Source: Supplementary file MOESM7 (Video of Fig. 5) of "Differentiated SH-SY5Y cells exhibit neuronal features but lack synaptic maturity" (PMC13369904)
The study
The authors differentiate the human neuroblastoma line SH-SY5Y with several protocols for up to 28 days, and use immunostaining, electron microscopy, patch clamp and live imaging to ask how suitable the cells are as a model for synapse research.

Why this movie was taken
It is part of a live vesicle recycling assay. The cells were differentiated with retinoic acid and then BDNF, without the additional neurotrophic factors, and filmed at day 28. They were loaded with AM4-64, a dye that binds the plasma membrane reversibly and is taken up by endocytosis; dye left outside was quenched with SCAS. Imaging was done during stimulation with high-potassium (70 mM KCl) solution. Single panel, confocal with a wide pinhole (about 1 µm focus depth). The colours appear to show dye intensity, dark blue low to yellow high (not stated). The methods give one image every 2 s for 3 min; the movie has 99 frames, so its exact span is unsure. No clock or scale bar is visible.

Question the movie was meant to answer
What happens to the internalised dye during high-potassium stimulation?

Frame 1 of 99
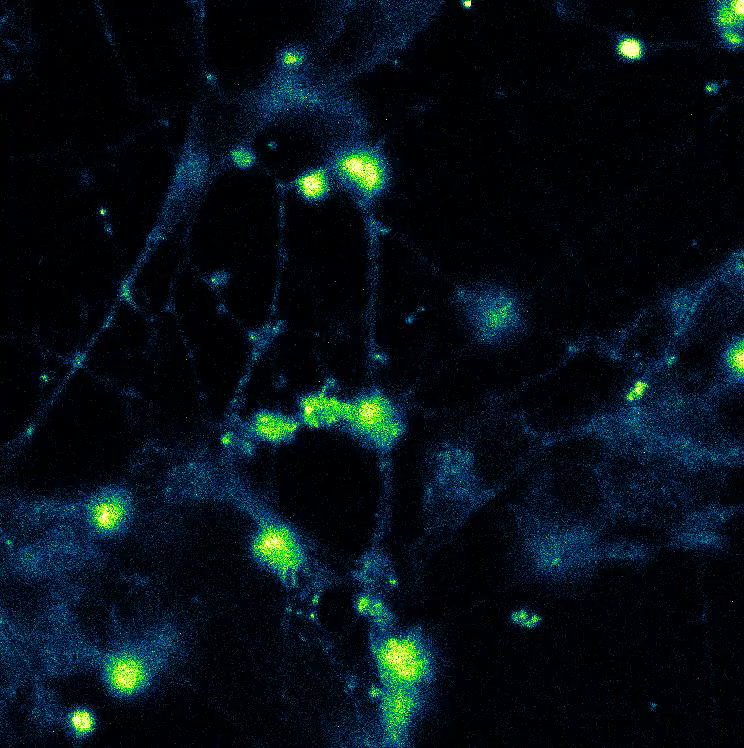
The RA- and BDNF-treated neuroblastoma cells form a loose network: compact, rounded bodies sit among flat, spread cells, and thin, beaded neurites run between them. Retinoic acid is known to push these cells out of division and raise TrkB, through which BDNF supports survival and neurite growth.

AM4-64 enters as endocytosis pinches off plasma membrane, so with outside dye quenched by SCAS, the remaining signal should mostly mark internal membrane. In mature nerve terminals, high potassium depolarises the membrane, calcium enters through voltage-gated channels, and vesicles fuse. Dye in recycling vesicles would then escape and be quenched, dimming individual puncta within seconds to tens of seconds. Dye held in endosomes or lysosomes would largely stay.

At this starting point the cells hold abundant dye, but mostly in the rounded bodies and the clustered chain joined to neurites. Flat cells carry a faint, diffuse signal, and neurites only modest beads at swellings and branch points. This suggests much uptake is general endocytosis in cell bodies, although some of the brightest isolated bodies may be dying cells or debris. The beads are candidate release sites, but position alone cannot show that they contain synaptic vesicles. One frame also cannot show whether release has begun.

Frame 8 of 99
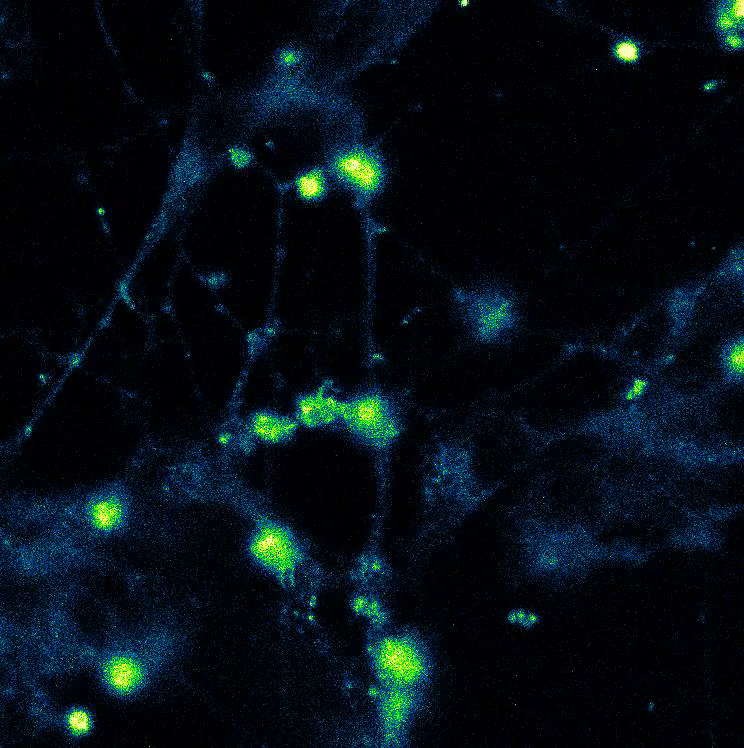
About 14 s on, at 2 s per image, the cells have not released their dye in any concerted step, but a gradual fade has begun. The rounded bodies, the clustered chain and most neurite beads still show roughly nine-tenths or more of their displayed AM4-64 signal, while the flat cells beside them lose more: about a fifth on the right and a seventh above. The fade runs from the first image, so bleaching, a small focus change or slow dye loss could each explain it. If the potassium has already reached the cells, most of this dye is probably not in a readily releasable vesicle pool, but in endosomes or lysosomes. The onset of stimulation is not marked, so a delayed response remains possible.

The cells also rearrange their dye stores. In the upper swelling on the process below the clustered chain, a compact granule at the edge blurs away within about 6 s, and a few seconds later another is distinct inside the swelling; the fine process on top of the chain changes shape. The granules are probably endosomes jostling or being carried along microtubules. A punctum that moves or leaves focus can therefore mimic release at a fixed spot.

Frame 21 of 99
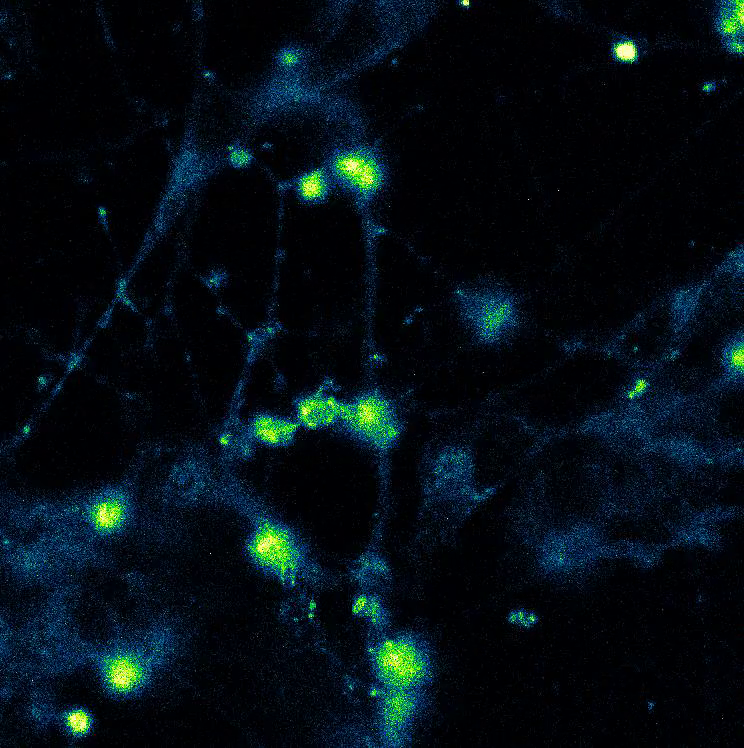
About 40 s in, the cells still keep most of their AM4-64. The rounded bodies and the bead at the neurite end beside the chain hold their signal well, and the gradual fade of the flat cells slows. In hippocampal boutons, dye loss in 60 mM potassium has a time constant near 15 s [PMC3824072], so a ready vesicle pool stimulated from the start should largely have emptied by now. This strengthens the idea that most of the dye sits elsewhere, although weak depolarisation or late arrival of potassium could look the same.

Changes are local and mixed. On the long left-hand neurite, the swelling where a side branch leaves loses about half of its compact bead signal, while the beads further along the same neurite keep theirs. Release, spreading of the dye or movement out of focus could each do this, but a shared calcium trigger should have affected its neighbours too. In the upper swelling below the chain, the distinct granules fade into a diffuse patch, whereas the two main puncta beside the neighbouring rounded cell stay compact. Some granules may have fused and lost dye to quenching, but their earlier shuffling makes movement at least as likely.

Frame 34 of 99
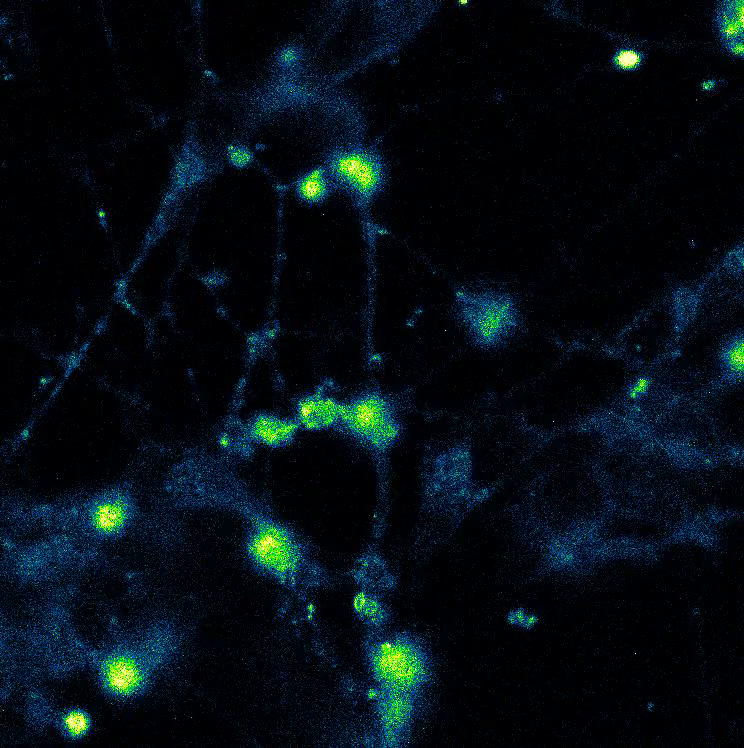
By about 66 s, the cells still show no concerted dye loss: the rounded bodies, the clustered chain, the bead at the main neurite branch point and the bead at the neurite end beside the chain keep most of their AM4-64. The flat cells and the small body on the upper one continue to fade gradually, the small body to about two-thirds of its starting signal. This has no sudden onset, so slow release, bleaching and defocus remain open.

Transport is now clearer than release. In the thin neurite that runs from the branched neurite toward the left end of the chain, a dye bead that had stayed almost still sets off at about 42 s and is carried steadily toward the chain. It is probably an endosome moving along microtubules, and its dye travels with it rather than being lost.

The upper swelling on the process below the chain goes from a patchy crescent to a rounder, hollow-looking outline, and the granule-filled body beneath it resolves into ring-like lobes. This could be local swelling, since high potassium can draw in ions and water, or large dye-lined endosomes turning into view. One bright isolated body shifts position, suggesting a loosely attached dying cell or debris.

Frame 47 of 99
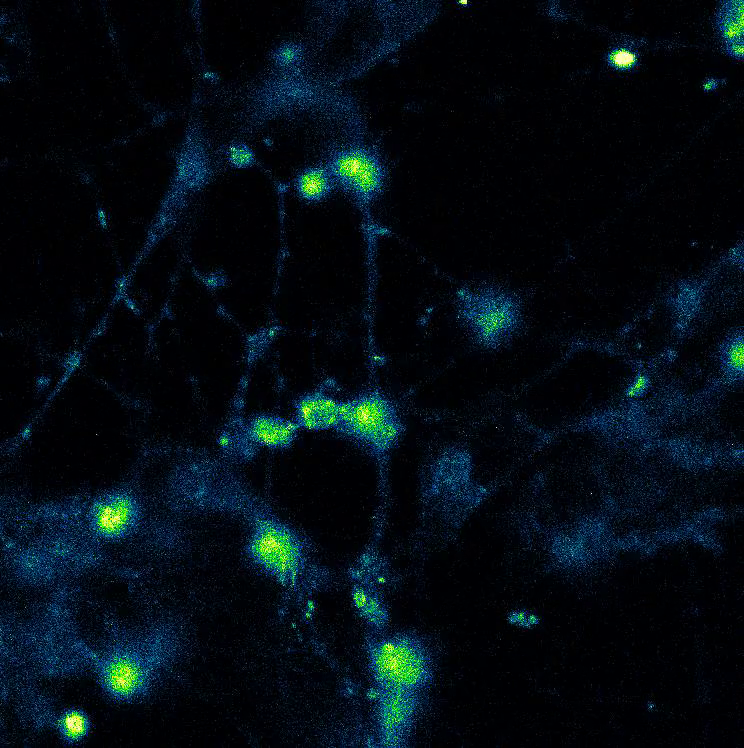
By about 92 s, the cells still hold most of their AM4-64: the rounded bodies, the clustered chain and the small bead at its neurite end stay well labelled, while the flat cells keep fading slowly. If potassium arrived early, this increasingly points to dye in endosomes or lysosomes, or to weak coupling between depolarisation and fusion.

Traffic and remodelling continue. From about 80 s, one rounded body on the left flat cell sheet becomes notched, with two lobes. Its dye is redistributed rather than lost, probably because internal compartments shift or the body turns or blebs. In the upper swelling below the chain, the hollow outline breaks into irregular patches, and about halfway through the interval a compact punctum appears at its edge and remains. Exocytosis into quencher should remove signal, so this gain probably reflects an endosome carried in, or rotating into focus. The earlier swelling idea is weakened, since the rounded shape did not last.

The bead in the thin neurite travels on toward the chain more slowly. A bead beside the long left-hand neurite drops to about two-thirds between 80 and 92 s and looks broader, which suits defocus as well as release; the next bead along does not follow.

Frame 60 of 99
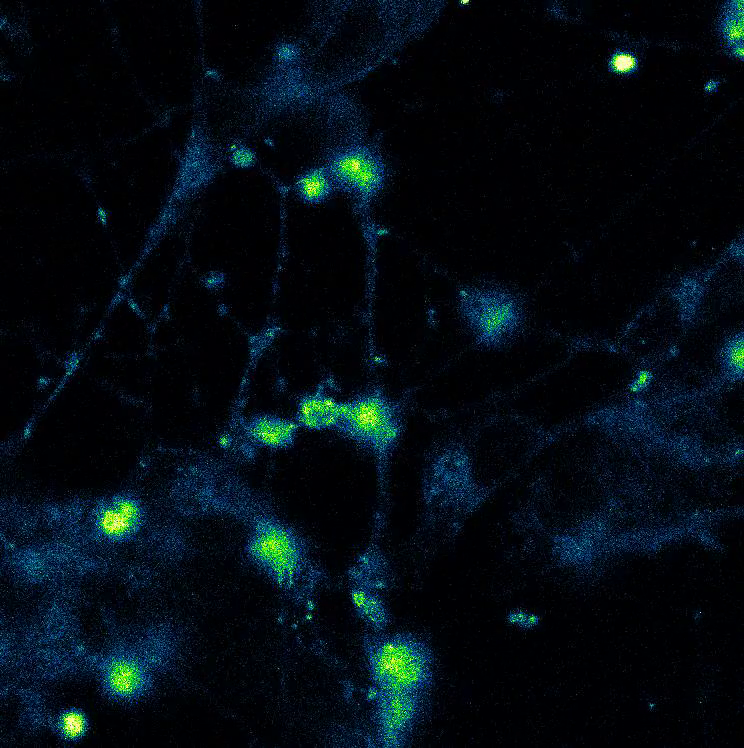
By about 118 s, the cells still show no concerted release, but the gradual fade has now reached the large stores: the clustered chain and several rounded bodies are at about four-fifths of their starting signal, and the right and upper flat cells at little more than half. There is no sudden step, and the notched body and the small isolated body near it do not fade at all, so uneven focus plus bleaching fits at least as well as slow release. If the potassium arrived early, the slow course further favours dye held in endosomes or lysosomes, or weak coupling of depolarisation to fusion.

The bead in the thin neurite makes a second quick run between about 100 and 110 s and then almost stops close to the left end of the chain. Runs separated by pauses are typical of organelles pulled along microtubules, so this is probably a dye-filled endosome.

The compact punctum at the edge of the upper swelling stays bright for most of the interval, then blurs abruptly at about 116 s. Fusion and quenching could do this, but so could a short movement out of focus. The notched body's two lobes become more separate, again without obvious dye loss.

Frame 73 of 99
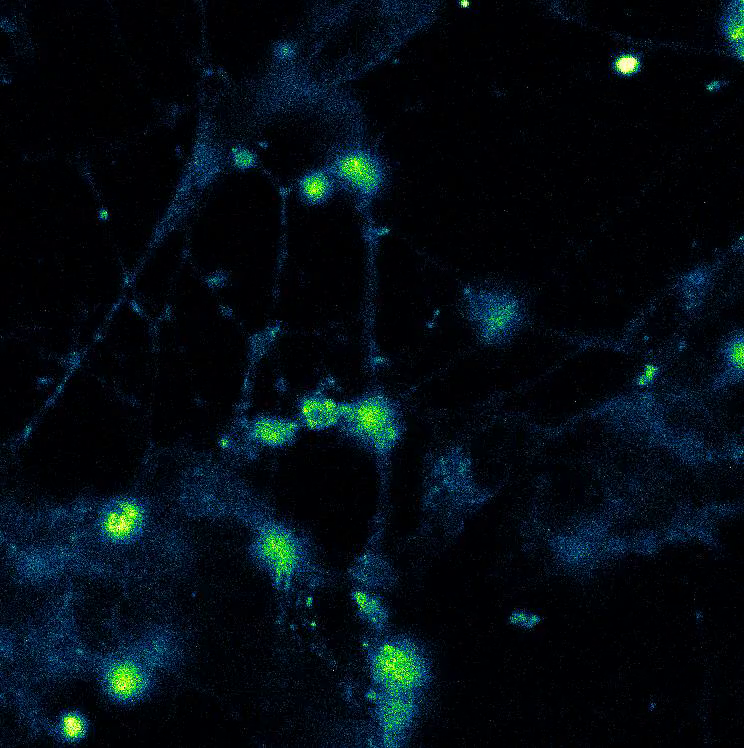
By about 144 s, the cells still hold most of the dye in their large stores, but the gradual fade continues. The rounded cell beside the swellings and the upper cell pair are at about two-thirds to three-quarters of their starting AM4-64 signal, and most neurite beads are weaker than at the start, without a sudden step. Slow release could contribute, but bleaching and defocus would also dim cell bodies, flat cells and beads together.

The punctum at the edge of the upper swelling regains full brightness by about 126 s. Dye lost into quencher would not return, so its abrupt dimming was movement or focus rather than release. It then shifts toward the ring-like body beneath and is gone by about 134 s; it may have joined that body, left focus or fused. The upper swelling is left as a diffuse haze, and the ring-like body becomes more compact.

Beside the rounded cell, the lower of the two main puncta jumps outward at about 138 s and the gap between them widens, so they probably lie on carried endosomes or in a moving fine process. The bead that had travelled along the thin neurite now sits almost still. The notched body keeps its lobes and dye, so its rearrangement is lasting rather than a release event.

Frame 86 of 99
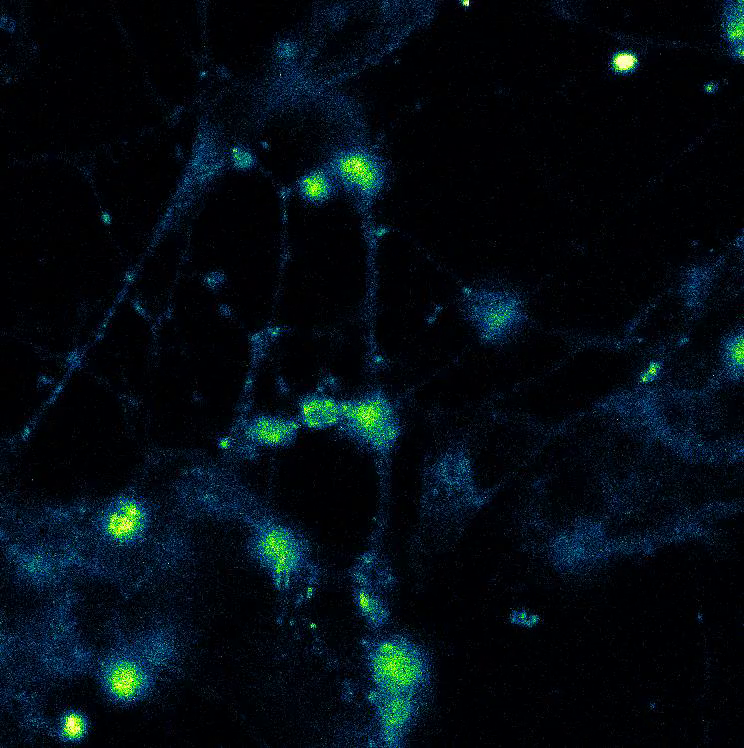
By about 170 s, the cells' gradual fade has nearly levelled off. The clustered chain is at about three-quarters and the rounded cell beside the swellings at about two-thirds of their starting AM4-64 signal, while the right and upper flat cells are near half. The notched body and the small isolated body near it keep almost all of theirs. So uneven a loss, greatest in thin flat cells rather than in beads, does not look like vesicles emptying at release sites; bleaching and regional defocus probably explain much of it. If potassium arrived early, sustained depolarisation has not mobilised the large stores, which fits dye in endosomes or lysosomes, or weak coupling to fusion.

The upper swelling regains a patchy, granular outline, so its haze was probably not release: dye already lost into quencher would not return, whereas granules moving back into focus would. Of the two main puncta beside the rounded cell, the upper moves toward the cell and becomes less compact while the lower stays in place, so the gap between them keeps widening. This is movement of dye-bearing membrane rather than a shared response. The notched body keeps its lobes.

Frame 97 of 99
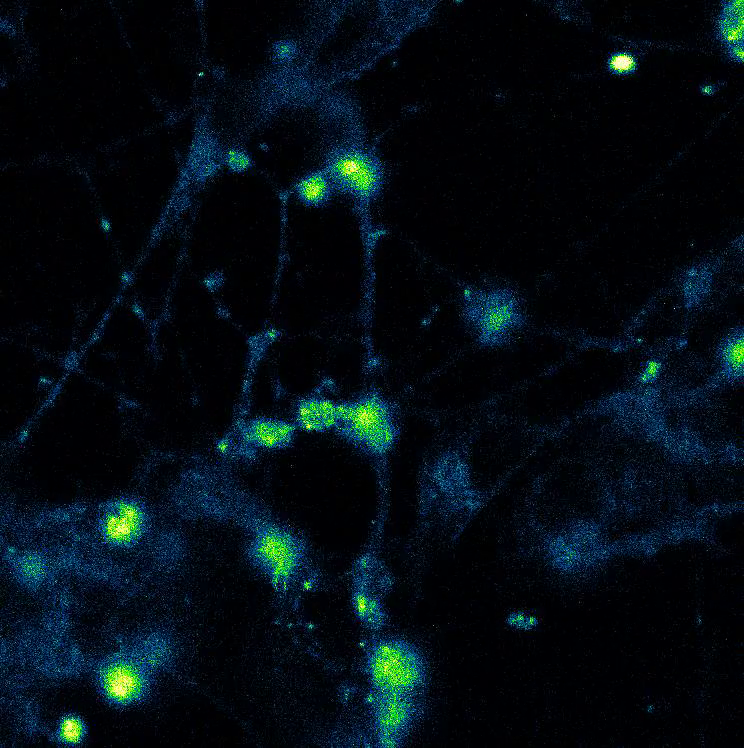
By about 192 s, close to the movie's end, the cells look brighter again. From about 176 s the AM4-64 signal rises by roughly a tenth across rounded bodies, the clustered chain, flat cells and neurites alike, and by more than a quarter in part of the left flat sheet, where a diffuse spot also becomes distinct. Bleached or quenched dye would not return within seconds, so focus or illumination has probably changed, with the field shifting slightly as well. Some of the earlier fade therefore need not be dye loss.

Against this rise, the bead on the process just above the chain dims by about a fifth and broadens between about 170 and 176 s and stays weak, while the process itself persists. It is a reasonable candidate for local release, though spreading or tilting out of focus fits too, and the bead at the main branch point brightens instead.

Beside the rounded cell, the upper punctum is compact again and has moved further toward the cell. The notched body's gap deepens without dye loss. If potassium arrived as intended, most dye probably sits in endosomes or lysosomes, or depolarisation couples weakly to fusion. A small vesicle pool, or one emptied before filming, cannot be excluded.

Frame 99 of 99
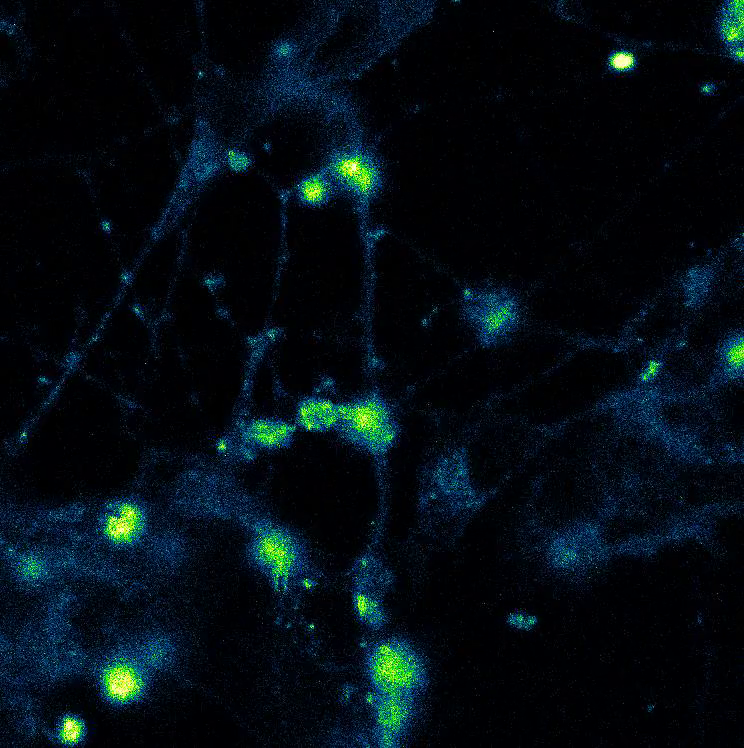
The cells show no clear biological change over the last 4 s, and the movie ends at about 196 s with most of the AM4-64 in their large stores still inside. The rounded bodies, the clustered chain, the bead at its neurite end and the main puncta beside the rounded cell all persist, and the notched body keeps its gap. The bead on the process just above the chain stays weak, flickering at about half its starting signal.

Over the whole movie, granules moved and rearranged, and dye signal faded gradually in flat cells, many beads and some bodies before partly recovering, but no group of neurite beads dimmed in a shared step. If the potassium arrived as intended, the stimulus did not empty most of the internalised dye. Storage in endosomes or lysosomes is probably the main reason, although weak depolarisation, sparse calcium channels or immature fusion machinery would look alike. A small or slow releasable pool could still be hidden, and only bead-by-bead traces with an unstimulated bleaching control would reveal it.

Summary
SH-SY5Y cells given retinoic acid and BDNF take up AM4-64 by endocytosis, and SCAS quenches dye outside. In mature terminals, depolarisation admits calcium, vesicles fuse and their dye is lost; in hippocampal boutons in 60 mM potassium the time constant is near 15 s [PMC3824072]. Here most dye sits in rounded bodies and the clustered chain at 0 s, with less in neurite beads.

The cells show no shared step of dimming. Their signal fades gradually from the first image, most in the right and upper flat cells (to about half by 170 s), less in the chain and typical beads (to about three-quarters), and hardly at all in the notched body. From about 176 s it rises again by roughly a tenth across the field, which lost dye could not do, so focus or illumination contributes. Slow release and bleaching could account for the rest.

Meanwhile a bead is carried in runs along a thin neurite from about 42 to 145 s, granules shuffle in the swellings below the chain, and a rounded body becomes notched from about 80 s. The cells probably hold much of their dye in endosomes or lysosomes, but no compartment marker shows this.

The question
Most internalised dye in the large stores stays in the cells during the nominal high-potassium period. The rounded bodies and chain remain well labelled throughout, and the bead at the chain's neurite end persists. Many small structures dim, but slowly or at different times, and one bright punctum that dimmed abruptly at 116 s was back by 126 s. Such changes are not convincing evidence of evoked exocytosis.

The movie answers partly: it argues against rapid loss of most dye, but cannot exclude slow or small-scale vesicle release. Potassium arrival is unmarked, movement and focus alter puncta, and there is no unstimulated bleaching control; the other three films of this assay also fade gradually in weakly labelled areas. It also cannot tell whether non-released dye is in vesicles.

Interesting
1. A dye bead in the thin neurite leading toward the left end of the chain stays still for about 40 s, then advances in runs and pauses until about 145 s, with a fainter spot following it. It is probably an endosome on microtubules, though a swelling drawn along the neurite is possible. I am confident of the movement, less of the cargo. Lysosome or late-endosome labels, with and without microtubule disruption, would test it.

2. An elongated granular body beside the right-hand flat cells shifts gradually between 40 and 170 s, and the nearby process shifts the same way while much of the field moves differently. The cell or process may be contracting and carrying it. I am moderately sure of local movement. Tracking with and without potassium, and with myosin II inhibition, would separate contraction, transport and drift.

3. The notched body forms its two lobes at about 80 to 92 s and keeps them to the end with little dye loss, while drifting further than the chain or the upper cells. It could be blebbing, turning or shifting compartments; a dying cell is possible. I am confident of the shape change, not the cause. Z-stacks with viability and lysosome dyes, with and without potassium, would help.

